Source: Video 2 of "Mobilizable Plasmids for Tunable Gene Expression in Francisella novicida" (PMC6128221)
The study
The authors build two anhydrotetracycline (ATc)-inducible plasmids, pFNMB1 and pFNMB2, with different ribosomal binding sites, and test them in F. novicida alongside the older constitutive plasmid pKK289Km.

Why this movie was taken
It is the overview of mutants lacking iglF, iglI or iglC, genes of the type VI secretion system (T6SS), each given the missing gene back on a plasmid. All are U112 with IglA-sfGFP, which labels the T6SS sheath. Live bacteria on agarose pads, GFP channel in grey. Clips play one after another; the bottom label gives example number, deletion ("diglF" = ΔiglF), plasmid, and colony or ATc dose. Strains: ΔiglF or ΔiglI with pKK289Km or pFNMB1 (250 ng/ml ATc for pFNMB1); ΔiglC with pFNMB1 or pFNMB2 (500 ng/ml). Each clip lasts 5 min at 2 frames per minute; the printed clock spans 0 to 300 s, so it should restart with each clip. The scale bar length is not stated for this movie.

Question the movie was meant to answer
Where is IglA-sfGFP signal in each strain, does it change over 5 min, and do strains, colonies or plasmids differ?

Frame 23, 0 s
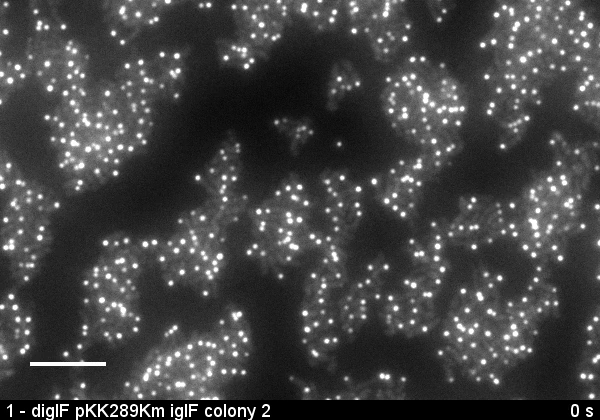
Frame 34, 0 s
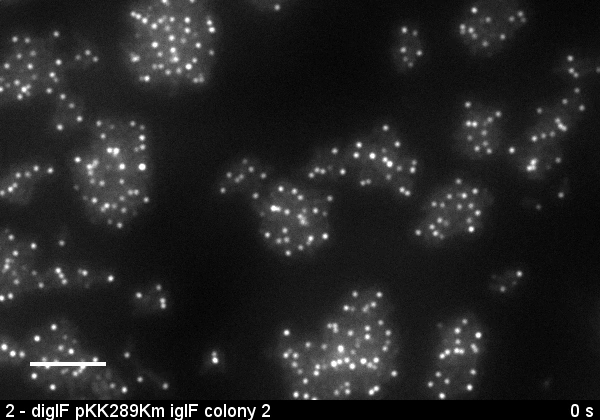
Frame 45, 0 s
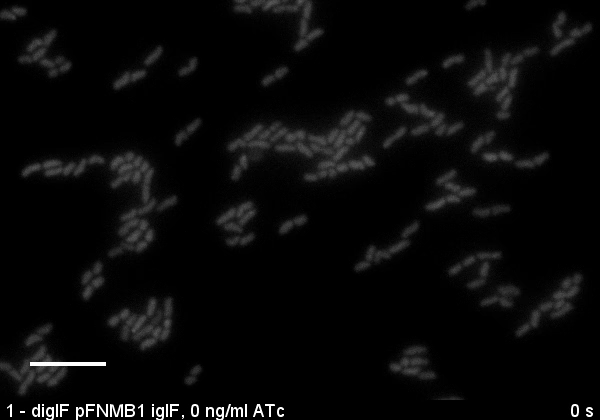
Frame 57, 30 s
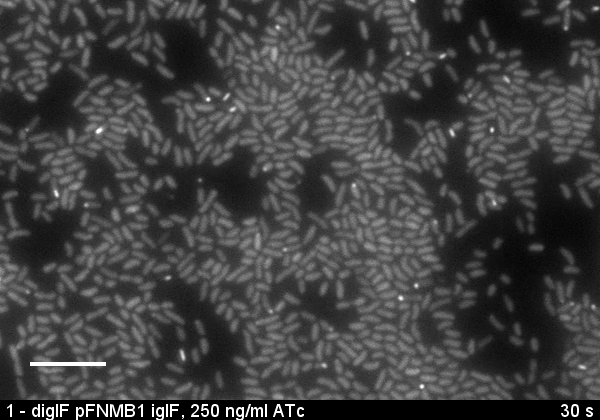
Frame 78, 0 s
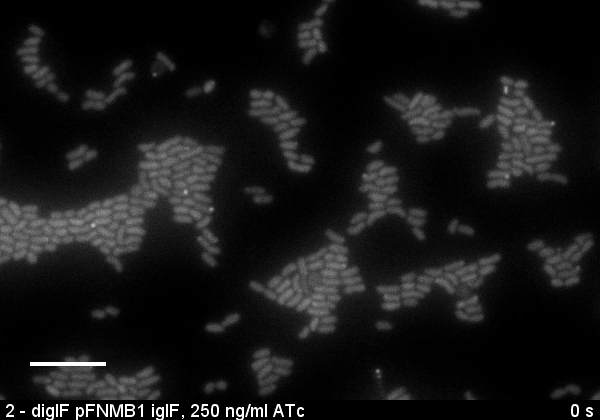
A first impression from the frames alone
Two different complemented mutants share an abundant, static IglA-cluster state that neither uninduced mutant shows. Seen: many cells hold one intense round focus that stays put for 270-300 s, over a weak cytoplasmic pool and without rods. Colony 1 of the same constructs cycles (iglF) or stays diffuse (iglI), and uninduced ΔiglF and ΔiglI on pFNMB1 keep IglA diffuse. Established: earlier work cited in the notes reports contracted sheaths or non-dynamic foci persisting without ClpB. Inference: lack of complementation alone cannot explain this state, so these clones may share a second change, such as failed ClpB recycling, unbalanced constitutive expression or a plasmid or strain change. One cause acting in both mutants would be a property of the system or vector, not of IglF or IglI.

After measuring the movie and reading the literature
Some rescued clones only form static protein clumps
In two different Francisella mutants given their missing gene back on an older plasmid, one colony of each filled with bright, unmoving clumps of a secretion-machine protein, a failure the authors themselves report and show, and a third mutant in the same movie shows it too.

What made these two clones fail is untested: no sequencing, protein levels or ClpB imaging exist for them, and each mutant is represented by one colony 2 clone and two chosen fields.

What is seen is solid. The Francisella T6SS sheath normally assembles, contracts and is taken apart. In colony 2 of ΔiglF and of ΔiglI on pKK289Km, IglA instead sits in round foci: 1227 of 1295 (95%), in 4 of 4 fields, are followed through every frame to 300 s, against 11 to 17% for shifted positions. The same test gives 14 of 122 and 21 of 147 in two fields with working sheaths. Only 17 of 1295 foci could be single rods. There are roughly 0.5 to 1 foci per cell by area. Uninduced ΔiglF and ΔiglI on pFNMB1 show one focus in four fields. Drift and duplicate fields are excluded; saturation prevents brightness comparison. The close-up movie agrees in 4 of 4 clips but is not independent.

Some measurements cut the other way. Sixty-eight foci were lost and 74 appeared, so the state is nearly, not perfectly, static. Cycling in iglF colony 1 is clear by turnover in only one of two fields. Induced pFNMB1 example 2 has few assemblies for either gene.

The interpretation holds in part. Absence of IglF or IglI alone does not predict foci, as the uninduced strains and earlier deletions show, although those strains carry another plasmid or none. But the note omits uninduced ΔiglC on pFNMB2, where 912 of 945 foci are static without pKK289Km. ATc makes these fewer, yet 323 of 350 stay static. Static foci were also known from ΔclpB and ΔclpB/pdpB cells. The state therefore looks like an end point that several faults can reach, so two clones sharing it is weak evidence for one shared cause.

The source paper already reports it: independently isolated pKK289Km colonies gave no complementation, partial complementation or only aggregates, which the authors attribute to possible spontaneous deletions or variable expression. Figure 4A and 4B show these clones, 4C and 4D the uninduced controls, 4E and 4F ΔiglC aggregates; Figure 3C shows uneven pKK289Km expression. Figure 5 concerns pFNMB1 only.

What is added is counting, and the point that insert loss alone would give the diffuse phenotype. This is a documented caution about a plasmid. Sequencing both clones and titrating IglF and IglI would decide the cause.

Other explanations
1. Separate causes converging on one broken-T6SS end state (about 25%). For: ΔiglF, ΔiglI and ΔiglC strains all reach it, and ΔclpB and ΔclpB/pdpB also have static foci. Against: nothing excludes a shared vector cause.

2. Shared second defect in ClpB-type recycling (about 10%). For: ΔclpB cells mainly hold bright foci. Against: no ClpB evidence here; arising in both clones would be a coincidence; ΔiglC foci become fewer with ATc on pFNMB2. This last point is weak, because 323 of 350 remaining foci are still static and display contrast of those clips was adjusted.

3. Lack of IglF or IglI alone (about 5%). Against: 1 focus in 4 uninduced fields; the earlier paper saw rare assemblies in ΔiglF and none in ΔiglI. The first reader is right on this, though those controls carry a different plasmid.

4. Growth, display or mislabelling (about 5%). Against: two distinct fields per clone, negligible drift, normalised thresholds. Mislabelling cannot be tested.

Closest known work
Nearest: PMC6128221 (opened; the source): same clones, phenotype and a proposed explanation. Left as new: only counts and persistence, and the argument that insert loss alone does not predict foci.

PMC5481754 (opened): ΔclpB has mainly bright IglA-sfGFP foci and some non-dynamic foci occur in ΔclpB/pdpB, so static foci without a working T6SS were known. Differs: defined deletions, no complementation clones.

PMC8208517 (opened): calls ΔclpB foci 'sfGFP aggregates'; defined deletions.

PMC4604203 (opened): static TssF and TssK baseplate foci in E. coli; different proteins, normal function.

PMC7182274 and PMC5614524 (opened at passages): ClpB mutants, and a TssB mutation giving diffuse signal; neither reports this case. PMC5797969 and PMC5511345 (opened at passages): nothing relevant found.

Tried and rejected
First focus analysis returned no output. A low threshold counted cell bodies as foci and was discarded. Fixed and normalised thresholds agree for colony 2 but disagree for the ΔiglC pFNMB1 dose effect, so that effect is not claimed. My first version said ΔiglC foci are lost on induction; a check shows they are fewer but still static, so that was corrected. Video_1 correlation mostly reflects cell outlines and was not used. Focus brightness was not compared because of saturation. The plasmid difference in uninduced ΔiglC is not used as evidence for leaky dosage. Searches found only the source and the ClpB work.

